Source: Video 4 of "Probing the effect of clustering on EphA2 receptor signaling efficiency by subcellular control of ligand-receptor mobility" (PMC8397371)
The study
The authors make micropatterned glass substrates that show one cell the same ligand, ephrinA1, in two forms: mobile, on small supported lipid membrane corrals, and immobile, on polymer spots. RGD peptide on the surrounding surface lets cells spread. They compare signalling from the EphA2 receptor at the two kinds of region within the same living cell.

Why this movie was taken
It is part of the tests of signalling from EphA2 to the actin cytoskeleton. A live human MDA-MB-231 breast cancer cell, transfected with F-tractin-EGFP (reports F-actin), spreads on the substrate. Live imaging was by TIRF. Colours are not stated for the movie; green is presumably F-tractin-EGFP and red presumably Alexa 680-labelled ephrinA1. The first frame shows a whole cell on an array of red spots; the last appears to be an enlarged region, so the view probably changes during the file. The frames do not label which spots are mobile or immobile. Frame interval and scale are not given.

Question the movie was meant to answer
How is F-actin distributed over time as the cell spreads, and does it differ between mobile and immobile ephrinA1 regions?

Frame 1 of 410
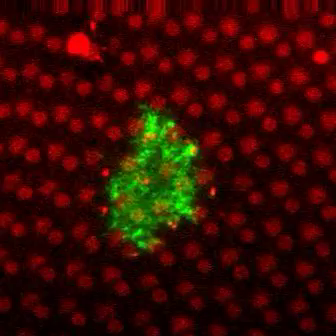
This MDA-MB-231 cell is reading two opposing cues through its underside: RGD between the spots, which integrins bind to anchor the cell and support actin-driven spreading, and ephrinA1 on the spots, the ligand for EphA2. In other work, ephrinA1 binding makes EphA2 activate RhoA, rounding and retracting cells including this line (PMC5739775). Ligand on a fluid membrane corral can be gathered by receptors into dense clusters, whereas ligand fixed on polymer cannot, so the experiment asks whether ligand mobility changes the actin response within one cell.

The cell has already attached and partly spread, its irregular footprint spanning a dozen or so ephrin spots. F-tractin shows a patchy basal actin network, densest near the margin and largely between spots, as expected if RGD adhesion supports assembly there, though TIRF would also dim over spots if the membrane sat higher.

The spots form two interleaved square arrays, one with slightly smaller discs, presumably the two ligand forms. EphrinA1 is condensed into small, intense puncta at about nine spots, some under the cell and four at or just beyond its visible actin edge, and all lie on the smaller-disc array. Larger discs under the same cell stay broad. The smaller discs are therefore probably the mobile corrals, where EphA2 has already gathered ligand, in places perhaps under thin, actin-poor membrane.

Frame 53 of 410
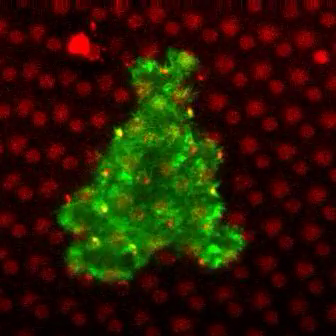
The cell is spreading fast, and its advancing edge is gathering mobile ephrinA1. Its footprint grows about 2.4-fold as protrusions extend from one end and from two corners opposite, leaving a three-lobed shape; dense F-actin at the lobe margins suggests assembly there is driving the edge forward.

More of the smaller discs collapse into single puncta as the edge reaches them, while neighbouring larger discs stay diffuse although the cell covers them too. Contact alone is therefore not enough, which strengthens the reading that the smaller-disc array holds the mobile ligand. Most new puncta near the edge sit on the cell-facing side of their corral, probably because EphA2–ephrin clusters are carried inward, perhaps by retrograde actin flow, until the corral boundary stops them.

F-actin then builds up at many puncta, including the four that began at or outside the visible actin edge. At one punctum near the lower margin it brightens, then largely fades as the edge moves past, so this response can be transient. Larger discs lack such compact foci, though one at the end lobe carries broad F-actin as the edge crosses it and loses it once the edge has moved on. Clustering has not stopped overall spreading so far.

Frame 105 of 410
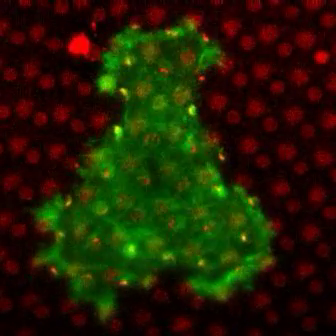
The cell keeps spreading, but mostly at its lobes: the end lobe broadens and the opposite corners push outward, while the flanks between them stay nearly fixed. One flank even draws back slightly, leaving an ephrinA1 punctum at or beyond the actin margin. The bright foci on these stalled flanks keep their F-actin, so EphA2 clusters may locally resist advance, although tension between the lobes could also hold the edge there.

Puncta near one advancing corner and in the notch show the order of events: ephrinA1 condenses first, F-actin builds up next, and the edge then moves past. Inside the cell, several older foci lose actin while one strengthens, so the response varies in duration.

Larger discs remain diffuse after being covered. One of them, at the shoulder of the end lobe, nevertheless fills with dense, even F-actin as the margin reaches it and still holds it at the end, so presumably immobile ligand, or simply edge assembly above it, can also go with strong actin at the margin. That actin covers the whole disc rather than forming a compact focus beside condensed ligand. Interior actin becomes more even as dense assembly concentrates at the margin.

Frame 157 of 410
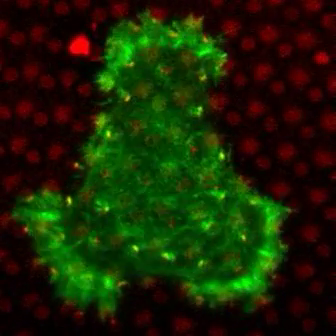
The cell is reorganising F-actin more than expanding: it concentrates actin into thick peripheral bands at the lobes, leaving a thinner basal network behind them. The fingers of one lower lobe merge into a broad sheet, the cleft beside the opposite corner fills, and thin spikes, probably filopodia, project from the edge. Sparse protrusions have become a more continuous lamella, probably through branched actin assembly.

The flanks now partly advance. On one, the edge passes its bright EphA2 focus; on the other, actin reaches puncta previously at or outside the margin. My suggestion that clusters hold the flanks back is therefore weakened: any resistance is temporary. The notch between the lower lobes stays concave, perhaps held by tension.

Older interior clusters remain active. One weakly labelled punctum in the broad lobe gains a strong actin focus long after the edge passed, while others persist or fluctuate. EphA2 clustering can thus coincide with delayed or renewed actin assembly, not only a pulse at the edge. Larger covered discs stay diffuse and mostly lack such compact foci.

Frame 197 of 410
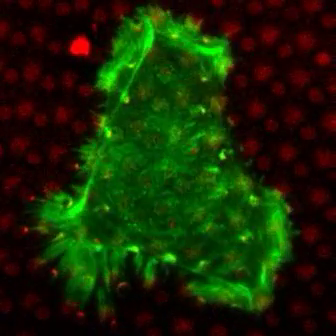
The cell has shifted from mainly spreading to pulling against its attachments. One lower lobe draws inward and its broad sheet splits into a fan of spikes and fingers, probably partly retraction fibres still held by adhesions. The continuous lamella formed there was thus temporary. The end lobe and opposite lower lobe hold or advance slightly, so the retraction is local.

F-actin tightens into narrow bands behind the lobe margins. Late in the interval, a straight cable appears along one flank, linking the end lobe to the retracting one and running beside EphA2–ephrin puncta. This suggests myosin tension, possibly promoted by EphA2–RhoA signalling, although spreading cells also become contractile without ephrin.

In the notch, the edge falls back to two formerly interior puncta that barely move. Their F-actin broadens into short arcs with fingers projecting outward, so clusters may serve as actin anchors. Other interior foci dim, while a mid-cell actin surge comes and goes.

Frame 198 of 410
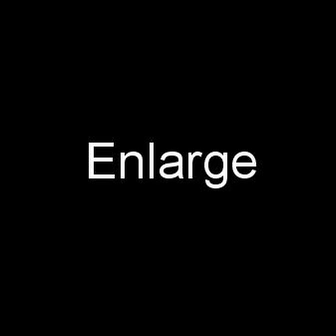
The cell is not visible here: a title card reading "Enlarge" replaces it, so the loss of F-tractin and ephrinA1 signal says nothing about its physiology. The whole-cell sequence ended with actin held in bands at the lobes and in a flank cable, one lower lobe partly retracted, and compact F-actin still sitting at many ephrinA1 puncta inside the cell and along its edges.

The coming close-up probably replays part of the same spreading, so a less spread cell there would mean an earlier time, not a new retraction. It should help test whether ephrinA1 condenses before F-actin builds up at a corral, and whether neighbouring diffuse, presumably immobile discs really lack such foci. The whole-cell view supports both but resolves single spots poorly.

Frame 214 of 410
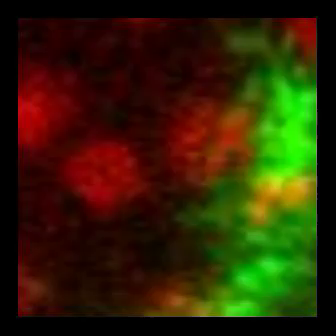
At this edge, the cell is meeting ephrinA1 in several states at once, from untouched to condensed. The scene matches the left flank at the very start of the whole-cell sequence, so this close-up restarts the same spreading from its first frame and is a closer look, not a second experiment.

Two discs beyond the actin margin remain broad and diffuse, as expected for ligand no receptor has gathered. The nearer one belongs to the smaller-disc array whose members condense elsewhere under this cell; the outermost one belongs to the larger-disc array, presumably immobile. So does the disc at the margin, which is dimmer and uneven, with faint F-actin over its cell-facing side, so thin membrane has probably just reached it. Within the actin zone, ephrinA1 on a smaller-array spot is concentrated into a few compact patches that overlap F-actin, probably EphA2 clusters on a mobile corral.

The strongest F-actin forms a dense band beside these patches rather than on them, so at this stage ordinary edge assembly on RGD, more than EphA2 signalling, may dominate here. This view alone cannot yet show whether clustering precedes actin build-up.

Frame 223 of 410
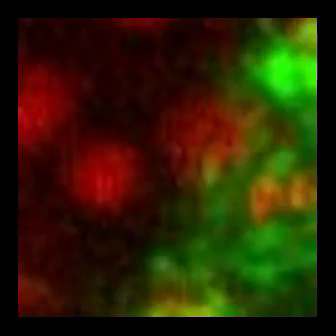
The edge is probing rather than advancing steadily, assembling F-actin in short-lived bursts that move along it. The dense band beside the margin disc hollows out, then breaks into branches reaching past the disc. These thin, and by the end strong F-actin is confined to a focus farther along the margin, near another ephrinA1 disc that now overlaps F-actin. Such rapid turnover fits lamellipodial assembly and disassembly more than stable adhesion-linked bundles, supporting the view that the band was mostly ordinary edge activity.

The compact ephrinA1 patches stay in place while F-actin over and beside them weakens, so clustered ligand does not by itself sustain dense actin here. At the lower margin, by contrast, F-actin builds up over ephrinA1 as the edge spreads locally.

The margin disc stays broad although actin repeatedly touches its cell-facing side. It may hold immobile ligand, or contact may still be too brief for EphA2 to gather it. The untouched discs remain diffuse.

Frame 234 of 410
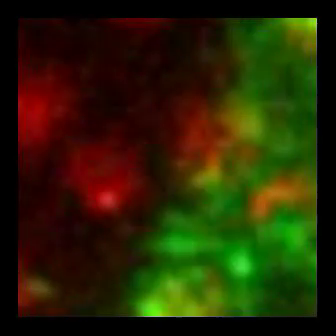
The cell is reaching ephrinA1 ahead of its dense actin edge. The disc that was untouched a moment ago gains a small bright ligand punctum on its lower side, while the rest of the disc dims. Faint F-actin seems to touch this spot as the punctum first appears, and the punctum then persists, so a thin filopodium or actin-poor membrane has probably let EphA2 begin gathering ligand on a mobile corral. No strong F-actin has built up there yet, which fits condensation coming before the main actin response.

The margin disc behaves differently under firmer contact. Two F-actin foci appear on its cell-facing side and its ligand looks patchy there, but no punctum forms, and its total ephrinA1 falls no faster than that of untouched discs of the same array. This fits ligand fixed in place, as its position in the larger-disc array predicts. Deeper in, two ligand patches join into an arc, so clusters on that mobile corral are still rearranging.

Meanwhile the strong F-actin focus farther along the margin disperses, leaving thinner, more even actin, and assembly strengthens along the lower edge as it spreads outward.

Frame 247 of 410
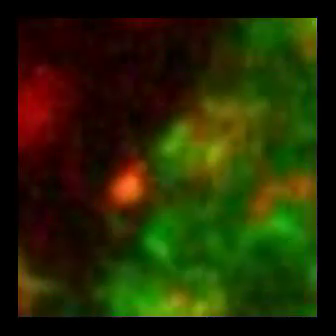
EphA2 has now gathered almost all the ligand on one mobile corral into a single cluster, and F-actin joins it only afterwards. The diffuse ephrinA1 around the punctum drains away as the punctum brightens, leaving the rest of the disc nearly empty. A small second punctum on its cell-facing side then appears to merge with it. F-tractin is weak at the cluster until the actin edge arrives beside it, then rises over it late in the interval, although spillover from very intense ligand could contribute. This is the clearest support so far for condensation preceding actin build-up.

The cluster also shifts toward the cell, consistent with inward transport on fluid lipid, probably coupled to actin flow.

The edge now covers most of the margin disc, whose ligand stays in loose patches rather than one punctum. Short actin bars near the lower edge form and reorient quickly, so much of the assembly remains transient. The farther, uncontacted disc stays diffuse, tying condensation to cell contact.

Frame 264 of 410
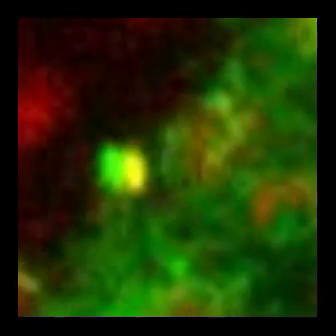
The EphA2–ephrin cluster has become a strong site of actin assembly, before the dense cell edge has enclosed it. F-tractin first rises over and just outside the condensed ephrinA1, then stays high there while the ligand moves little. Some of this F-actin forms lobes beyond the ligand, which largely answers my spillover concern and strengthens the order of condensation first, actin second.

The lobes lie on the side away from the cell and repeatedly change direction, growing largest at the end. Local polymerisation is therefore more likely than actin merely piling up by inward flow. Clustered EphA2 probably recruits adaptors that activate N-WASP and Arp2/3, although neither is labelled and a protruding membrane fold could add to the signal.

Thinner actin from the lower edge spreads up to the cluster. The covered margin disc keeps patchy ligand and only shifting, weaker actin, while the older ligand arc also lacks a strong focus. Clustered ligand alone thus does not set the response; timing or cluster density probably matters.

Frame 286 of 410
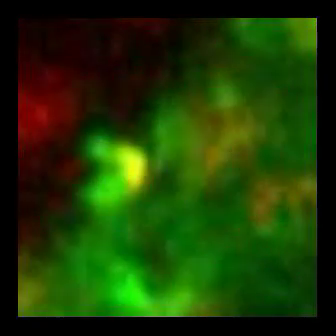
The EphA2–ephrin cluster keeps launching protrusions that do not last. Its outer F-actin lobe narrows into a finger and is almost gone by mid-interval, while the condensed ephrinA1 stays put and still overlaps F-tractin. A thin new finger then grows outward, followed by a broader lobe on the lower side, and by the end two lobes flank the cluster's outer face. The lobes are therefore renewed bursts of assembly, not one growing structure, and the cluster probably persists as a nucleation site while its filaments turn over. Such extensions may collapse because the emptied lipid corral offers integrins no RGD, though membrane lifting out of the TIRF field would also dim them.

Nearer the lower edge, a separate dense F-actin patch builds up and shifts without a matching compact ligand cluster, so strong assembly does not require EphA2 clustering. Thin actin increasingly fills the gap between the cluster and the margin disc, whose ligand stays patchy, while the uncontacted disc remains diffuse.

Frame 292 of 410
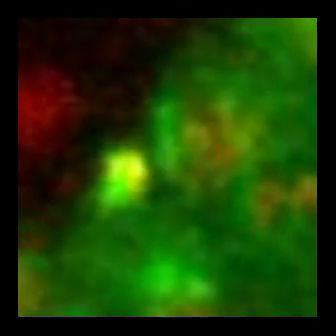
The EphA2–ephrin cluster goes through another cycle of actin collapse and regrowth, with its ligand barely moving. Both outer lobes disappear early, leaving compact F-tractin signal over the ephrinA1 and a thin tail toward the lower edge. F-actin then thickens again on the outer and lower face, but this time hugs the cluster instead of reaching across the emptied corral. The quick recovery at the same place supports a lasting nucleation site whose filaments turn over, although membrane lifting and resettling could contribute to the cycle.

The dense patch near the lower edge behaves differently: it drifts into the cell, broadens and dims. Retrograde flow could carry it, or assembly could shift inward, but it lacks the fixed position that condensed ligand seems to give actin at the cluster.

Along the outer side of the margin disc, the cell builds a narrow actin band parallel to its edge, probably ordinary edge assembly, while the covered ligand stays patchy. The uncontacted disc remains diffuse.

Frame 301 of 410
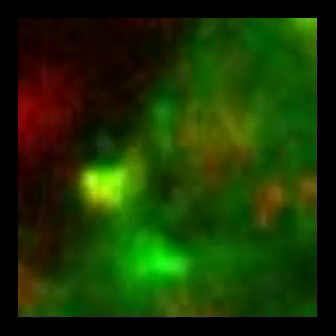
The EphA2–ephrin cluster is not fixed: the cell now moves it outward by roughly its own width, along the edge and toward the side where F-actin had just thickened. The older ligand arc and the uncontacted disc hold their positions, so this is real movement of ligand, as fluid lipid allows. My description of the cluster as staying at a fixed position therefore needs softening.

At first F-actin lies ahead of the ligand. As the ligand moves into that zone, an F-actin arm appears on its cell-facing side, then fades once the cluster has settled. The cluster may have been pulled along by linked filaments ahead, then pushed by assembly behind; an outward-moving membrane fold could also have carried it. Simple inward flow does not explain this step.

Near the lower edge, F-actin disperses, flickers, then rebuilds into a dense wedge without compact ephrinA1, again independent of clustering. The band beside the margin disc thins, and that disc's ligand remains patchy.

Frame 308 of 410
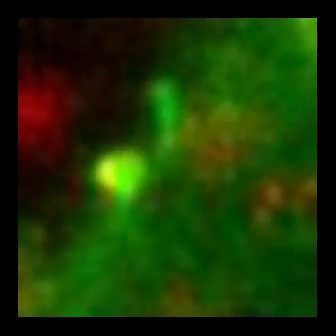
The two actin sites now behave very differently: the ligand-free wedge near the lower edge collapses almost at once, while the EphA2–ephrin cluster keeps dense F-actin throughout. This is the clearest contrast so far between transient edge assembly and a lasting, cluster-associated site, probably because clustered EphA2 keeps recruiting actin nucleators.

The cluster's F-actin is still being remodelled. An arm extends from its cell-facing side toward the margin disc, briefly meets other actin there, then shortens into a compact cap. The cluster shifts by less than its width in the same direction, partly reversing its outward step, so linked filaments may be drawing it back inward. By the end, F-actin is strongest on the cell-facing side and ligand on the outer side, so the earlier outer-side bias of assembly was not permanent.

Beside the margin disc, F-actin lengthens into a bar without compact ephrinA1, probably ordinary edge assembly. That disc's ligand stays patchy.

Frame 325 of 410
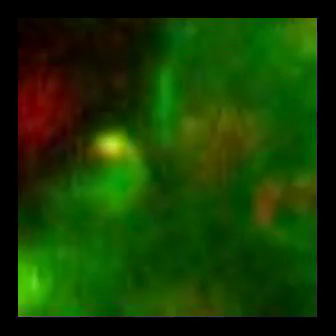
The cell moves the EphA2–ephrin cluster again, by nearly its own width, away from the lower edge and toward uncovered surface, while F-actin trails behind it. The cell-facing cap first stretches into a tail pointing toward the lower edge. The ligand then advances ahead of most of this actin, which broadens into a dimmer patch joined to it by a curved arm. This arrangement fits assembly behind the cluster pushing it across fluid lipid, although an advancing membrane could carry it and leave older filaments behind.

By the end, F-actin over the ligand itself has weakened. My description of a lasting dense actin site therefore needs softening: association persists, but its strength and position change.

Thin actin fills in below the cluster as the lower edge spreads, and a dense patch rebuilds at that margin. The bar beside the margin disc fades and partly recovers, while that disc's ligand stays broad and lacks a comparable actin focus.

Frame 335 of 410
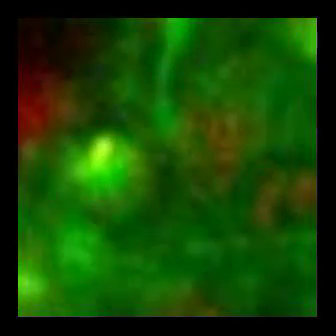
The cell renews strong actin assembly at the EphA2–ephrin cluster, first behind the ligand and then around it. The trailing F-actin narrows, brightens abruptly into a dense patch on the side toward the lower edge, then draws up to the cluster and partly envelops it by the end. The weakening in my last note was therefore another temporary dip, and clustered EphA2 probably renews nucleation in bursts.

The ligand no longer advances in its previous direction. It slides sideways instead, outward from the cell body by about a third of its own width, and stays within the outline of its original disc. Actin assembly behind it therefore does not simply push it forward; the corral boundary probably blocks that path and steers the cluster along the rim.

Between cluster and lower edge, a weaker actin patch forms and reshapes without compact ephrinA1. The bar beside the margin disc fades, then rebuilds as a longer strand, while that disc's ligand stays patchy. Thin actin spreads past the cluster and reaches the border of the outermost disc, whose ligand has not condensed, as expected if this larger-array disc holds immobile ligand, though contact is also recent.

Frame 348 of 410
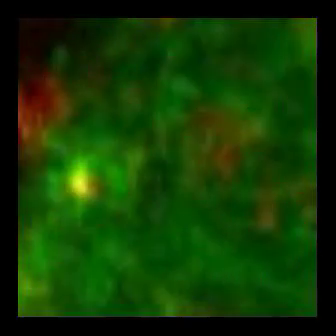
The cell drags the EphA2–ephrin cluster back toward the lower edge by more than its own width, then lets most of the actin beside it disassemble. The ligand first stretches into a short bar along the outer face of the dense F-actin patch. F-actin peaks around it midway, although the whole field brightens then too, and the bar rounds up into one compact cluster at its new place. Stretching and re-gathering fit receptor–ligand complexes flowing on fluid lipid, perhaps pressed along the corral rim by the actin inside, though inward pull by linked filaments could also contribute.

By the end, the dense patch has shrunk to faint F-tractin around the ligand, so condensed ephrinA1 again outlasts its actin burst.

Actin elsewhere also becomes more even: the strand beside the margin disc thins and nearly vanishes, and dense F-actin at the lower margin fades. The margin disc stays patchy, and the outermost disc stays broad despite faint actin at its border.

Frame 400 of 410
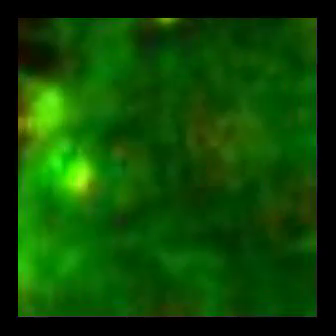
The cell now extends over the outermost ephrinA1 disc and assembles strong F-actin there in at least two bursts. F-tractin over the disc's cell-facing side climbs early, peaks within the first half of the interval, falls back to about half, then rises again into a dense focus near the end. The disc's ephrinA1 does not condense and dims no more than discs the cell has not touched, so EphA2 is probably not gathering it, as expected for a disc of the larger, presumably immobile array, though part of it lies outside the view. Recurrent strong actin can therefore occur without clustered ligand; because it rises as the margin crosses the disc, edge assembly is the simplest cause, although signalling from immobile ligand could contribute.

The established EphA2–ephrin cluster barely moves, yet its F-actin shrinks and swells repeatedly, ending as a broad patch on its outer side with ligand showing on the cell-facing side. This again fits bursts of nucleation at a lasting cluster, with the assembling side free to switch. A faint F-actin arc also comes and goes over the emptied part of the corral, so membrane carrying some actin does lie there. Dense actin also spreads along the nearby advancing margin, so edge assembly probably adds to the last burst.

The covered margin disc fades but stays patchy, without a comparable actin focus.

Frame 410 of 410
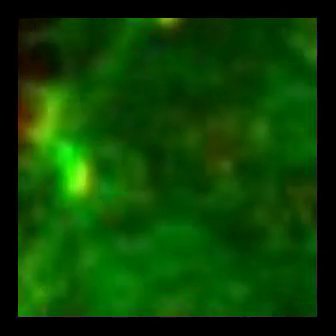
The cell renews actin assembly once more at the old EphA2–ephrin cluster, while actin over the outermost disc flickers. Around the cluster, the broad outer F-actin first shrinks to a compact core plus a small separate focus toward the outermost disc. Actin then fills the gap, ending as one dense bar while the ligand hardly moves and still shows on its cell-facing side. This fits repeated nucleation beside a lasting cluster, though the separate focus could be edge actin that joined it.

At the outermost disc, F-actin drops, flares again midway and then thins to a strip along the cell-facing border, with broad ephrinA1 visible beside it. The ligand has not condensed despite these repeated bursts, so bright F-actin had only masked it, and unstable edge assembly explains the actin well.

The covered margin disc remains faint and patchy without a strong focus. In this small field, the lasting actin site therefore sits on condensed ephrinA1 in the smaller-disc array, whereas actin over the two larger-array discs is either weak or tied to the passing margin. The older ligand arc, also on a smaller-array spot, still lacks a strong focus, so mobile ligand favours the response without guaranteeing it.

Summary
An MDA-MB-231 cell spreads on RGD while its EphA2 receptors sample ephrinA1 spots. Its footprint grows about 2.4-fold by frame 53 and 4.5-fold by 157, increasingly at its lobes, then stops growing as actin tightens into peripheral bands, one lower lobe partly retracts and a straight flank cable forms (197). The spots form two interleaved arrays. On the smaller-disc array, ephrinA1 collapses into puncta as the cell meets it, probably because EphA2 gathers ligand on fluid corrals; on the larger-disc array it stays broad.

After the title card (198–213), the close-up replays the same spreading frame for frame on one flank, so it adds detail, not a second case. One corral begins condensing around 230, is nearly emptied into a single cluster by 247, and carries strong F-actin by 264. That actin repeatedly weakens and regrows through 410 while the ligand persists and moves around inside its corral, consistent with a lasting nucleation site with rapid filament turnover, probably through N-WASP and Arp2/3, neither of which is labelled. Overall spreading continues despite clustering, although ephrinA1 often makes cells round up and retract (PMC5739775).

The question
Largely yes. As the cell spreads, F-actin shifts from a patchy basal network (frame 1) to bands at the lobe margins (157–197), with compact foci at many condensed puncta. The spot types are unlabelled, but position in the arrays separates them without using each disc's own behaviour: in every frame tested from 1 to 197, all or all but one of the condensed puncta beneath the cell that match a spot lie on the smaller-disc array. Another cell in this study (Video 2) shows the same split between two interleaved arrays. The smaller discs are therefore very probably the mobile corrals.

Well inside the cell, F-actin at least twice its local surroundings is present at about a third of mobile sites but only 3% of immobile ones, over many sites and frames. Condensation usually comes first: at 22 of 25 mobile sites strong F-actin follows it, typically by about 20 frames, although weak actin can already be present. The difference is smaller at the margin, where larger-array discs can also carry strong F-actin: one at the end lobe from about frame 90, and the outermost disc of the close-up in bursts (348–410). Some mobile clusters, such as the arc in the close-up, lack strong actin. This is one cell, and which array is mobile is inferred, not labelled.

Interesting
1. Actin at the cluster comes in bursts while the ligand persists (264–348). Nucleation may be cyclic, with feedback limiting each burst. I am fairly sure of the fluctuations, less of the cause, since membrane lifting would also dim TIRF. Test: image Arp2/3 or N-WASP with a membrane marker, and inhibit Arp2/3.

2. The cluster moves within its corral, from the cell-facing side (264) across to the outer side (301), to the side away from the lower edge (325), and back to the outer side (348), where it stays. Actin lies ahead, behind or beside it. In T-cell signalling condensates, Nck and N-WASP act as a clutch that couples clusters to moving actin (PMC6624021); a similar link here is a guess. Test: track many clusters while inhibiting Arp2/3 or myosin II, and vary lipid fluidity.

3. EphrinA1 begins condensing under little visible actin (1, 234). Filopodia or thin membrane may sample ligand ahead of the dense edge and start signalling early. I am moderately sure. Test: add a membrane marker and labelled EphA2, and perturb filopodia.

